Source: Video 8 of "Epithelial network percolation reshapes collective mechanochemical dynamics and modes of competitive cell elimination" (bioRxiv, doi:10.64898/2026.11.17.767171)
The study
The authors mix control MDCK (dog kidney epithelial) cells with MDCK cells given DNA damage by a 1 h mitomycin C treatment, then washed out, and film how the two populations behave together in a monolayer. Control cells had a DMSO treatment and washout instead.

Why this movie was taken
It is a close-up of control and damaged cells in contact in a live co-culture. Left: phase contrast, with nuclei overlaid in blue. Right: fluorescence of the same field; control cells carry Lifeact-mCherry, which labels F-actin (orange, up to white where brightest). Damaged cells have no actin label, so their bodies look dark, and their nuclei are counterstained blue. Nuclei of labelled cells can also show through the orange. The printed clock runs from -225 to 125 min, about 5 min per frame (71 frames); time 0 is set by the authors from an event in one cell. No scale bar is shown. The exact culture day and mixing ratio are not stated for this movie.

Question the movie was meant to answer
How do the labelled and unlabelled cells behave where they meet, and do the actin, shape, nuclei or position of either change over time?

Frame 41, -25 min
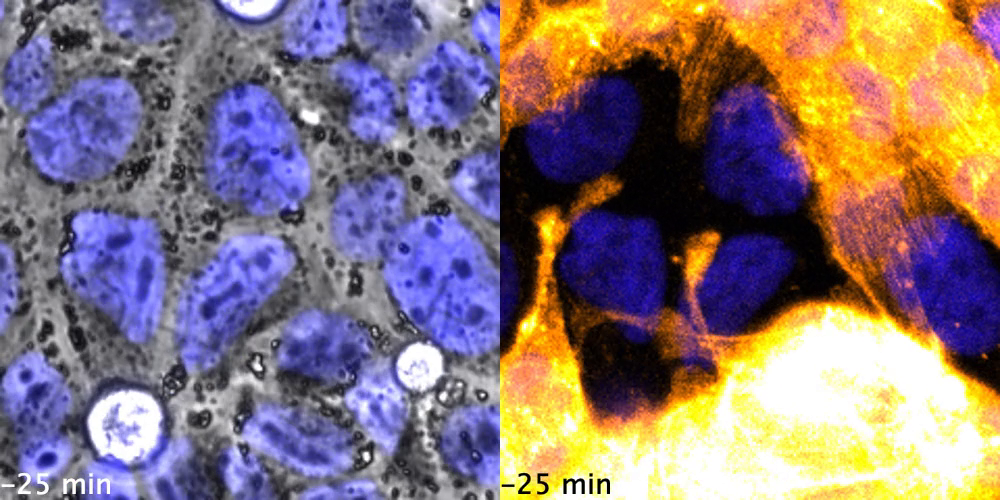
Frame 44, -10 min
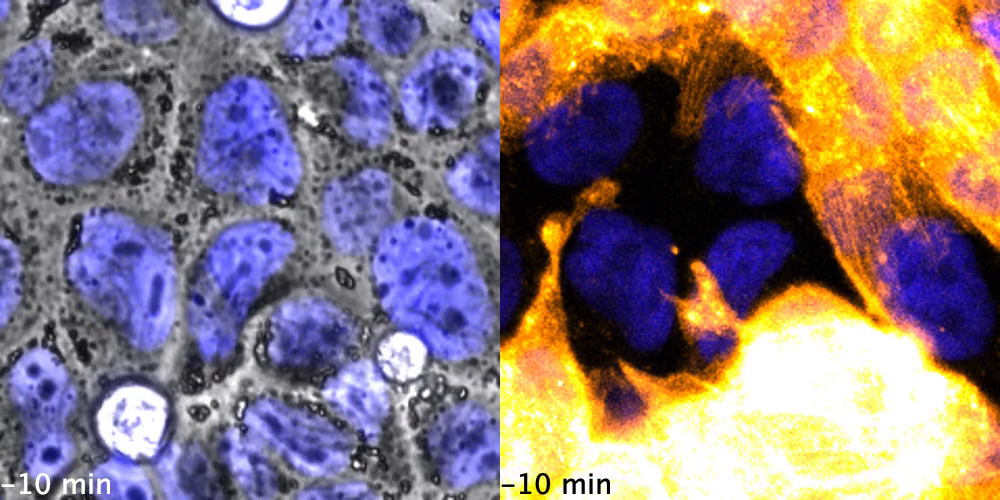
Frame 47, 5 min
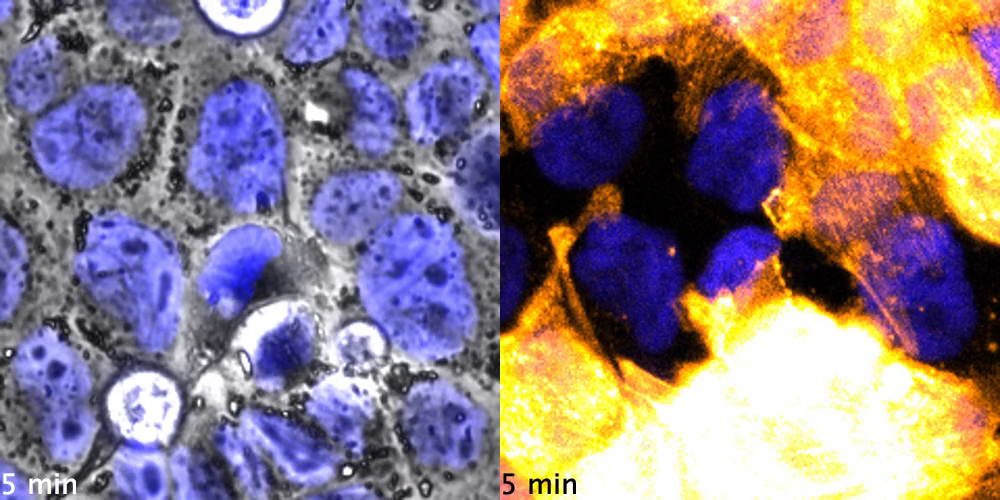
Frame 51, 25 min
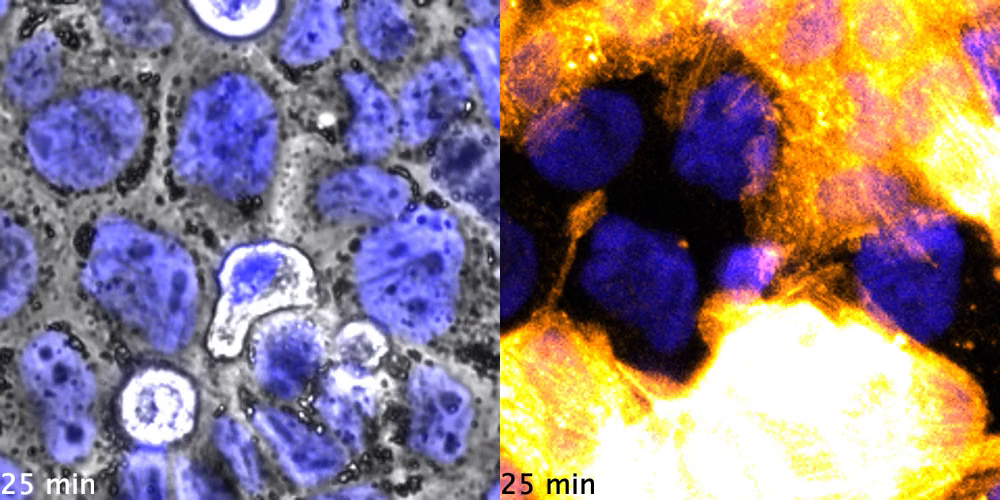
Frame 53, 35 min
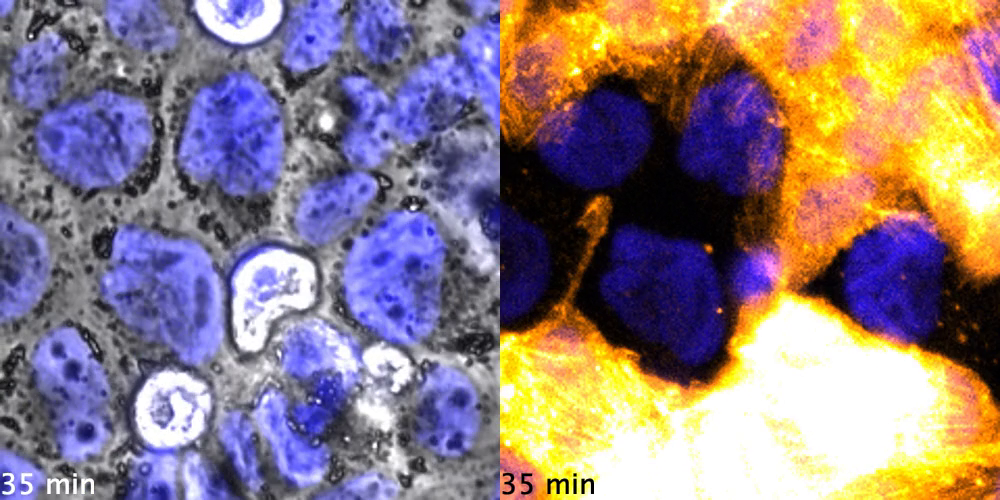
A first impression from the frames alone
Collapse of the damaged cell starts before the main closing advance, and closure is by crawling sheets with no complete control actin ring. Seen: the nucleus compacts by 0 min; an actin-rimmed sheet crosses it only at 5 min and mostly withdraws by 10 min; opposite control lamellae meet by 25 min and form straight bundles by 30-35 min. No closed Lifeact ring appears. Known: MDCK extrusions can combine basal lamellipodia with partial cables. Inference: the earlier control protrusions were not a steadily tightening closure, and the trigger may lie in the damaged cell. Damaged neighbours border part of the site, so an unlabelled arc of ring could be missed.

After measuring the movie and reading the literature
Damaged cell collapses first, then neighbours seal
In the one event filmed, a DNA-damaged cell's nucleus collapses within five minutes while a healthy neighbour's arm already overlaps it, and only afterwards do neighbouring sheets advance and meet, with no complete ring visible in the labelled cells.

Cause cannot be tested here: there is no caspase reporter, no z-stack for this movie, no actin label in damaged cells, and only one event (1 of 1), which did not repeat in the one other testable movie (0 of 1).

A DNA-damaged MDCK cell, unlabelled for actin, is removed between control neighbours carrying Lifeact. The first reader claimed that it collapsed before the neighbours' main advance, that crawling sheets closed the site without a complete ring, and that the trigger may lie in the damaged cell.

The collapse is real. The nucleus loses a third of its area in one 5 min step at 0 min while its mean blue signal rises 38%; both usable neighbouring nuclei stay flat. Time 0 was defined by the authors as onset of nuclear shrinkage, and slow shrinkage precedes it. A rimmed sheet appears at 5 min, partly withdraws at 10, and facing sheets meet at 25.

The order survives a test I had missed. Measured around the moving target nucleus, the actin-free fraction does not fall from -35 to 0 min (0.56 to 0.69) and drops to 0.57 at 5 min. My earlier reading, that 40% of the gap closed beforehand, fails: those lines were fixed in the field, their baseline followed a transient retraction, and equal falls occur in 6 of 27 pre-collapse windows.

The reader was wrong that a sheet crossed only at 5 min. Control actin overlay about two thirds of the nucleus at -45 to -40 min and a quarter to a third until collapse, so its refuting condition is partly met in projection. The 5 min advance is no larger than the earlier one; it persists on one side. Earlier protrusion was therefore fluctuating, not steadily tightening, as the reader inferred.

Labelled actin covers at most 64% of the nuclear circumference at 0-25 min, against 94% at Video 11's middle plane. The missing arc mostly faces unlabelled cells, and Video 11's ring is plane-dependent, so a ring is not excluded.

The authors favour arm retraction as the trigger, and the arm does shorten. But an earlier, larger withdrawal brought no abrupt collapse, and a partly covered neighbour survived. Persistence of damaged cells alone argues against a wholly autonomous trigger.

Neighbour lamellipodia and broken cables around dying MDCK cells are published (PMC7810754). In Video 11 and Fig. 6D the basal gap shrinks first. What is left is a possible difference in order between the two removal modes, from one event each.

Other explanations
Trigger rivals may overlap. (1) Damage-cell-intrinsic trigger: about 0.3. For: no net advance before collapse; neighbour lamellipodia coincide with caspase-3 rise in MDCK (PMC7810754). Against: the paper says MWO cells persist in solo culture. Untested. (2) Arm retraction triggers collapse (authors): about 0.35. For: arm shortens from -30 to 0, Fig. 5E. Against: greater coverage (63-68%) at -45/-40 was withdrawn by -35 with no abrupt collapse for 35 min; a neighbour nucleus covered 0.18-0.23 at -40 to -30 survived. (3) Borders squeeze before collapse, my first reading: lowered to about 0.15 because the co-moving test went against it. (4) Ring arc in unlabelled damaged neighbours: about 0.3; cannot be tested with label only in control cells. (5) Labelled ring in another plane: about 0.3; Video 11's ring is plane-dependent. (6) Push from an adjacent domed cell whose halo appears at 0: about 0.1, untested. (7) Focus or splice artefact: <0.05.

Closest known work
Nearest opened: PMC7810754 (passages and about 12,000 characters). Same: MDCK mosaics with labelled neighbours; basal lamellipodia and discontinuous actin cables; neighbour edge movement coincides with caspase-3 rise in the dying cell, also in natural extrusions, and is read there as a response to apoptosis. It also says low-density extrusion can occur by crawling with little purse-string, citing earlier work I did not open. Differs: mostly laser-induced death, no DNA-damage competition, no pre-existing arms, z data. Left as new: only that a cell already carrying a neighbour's arm is sealed this way, 1 event. PMC13522565 (abstract only): zebrafish epithelial clearance of apoptotic cells.

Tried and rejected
My first-draft claim that about 40% of the gap closes before collapse: rejected after the co-moving and null-window test. Fixed-box dark area: fluctuates with arms and field motion. Arm-tip tracking jumps before -40 min; used qualitatively only. Target track before -60 min merges with the 'top' nucleus, and the 'right' track merges too: discarded. Video 11 nuclear area before -6 min disturbed by dimming blue. Videos 9, 10, 13 as replicates. Not runnable here: caspase, two-colour actin, z-stacks, Rac or myosin block in one population.

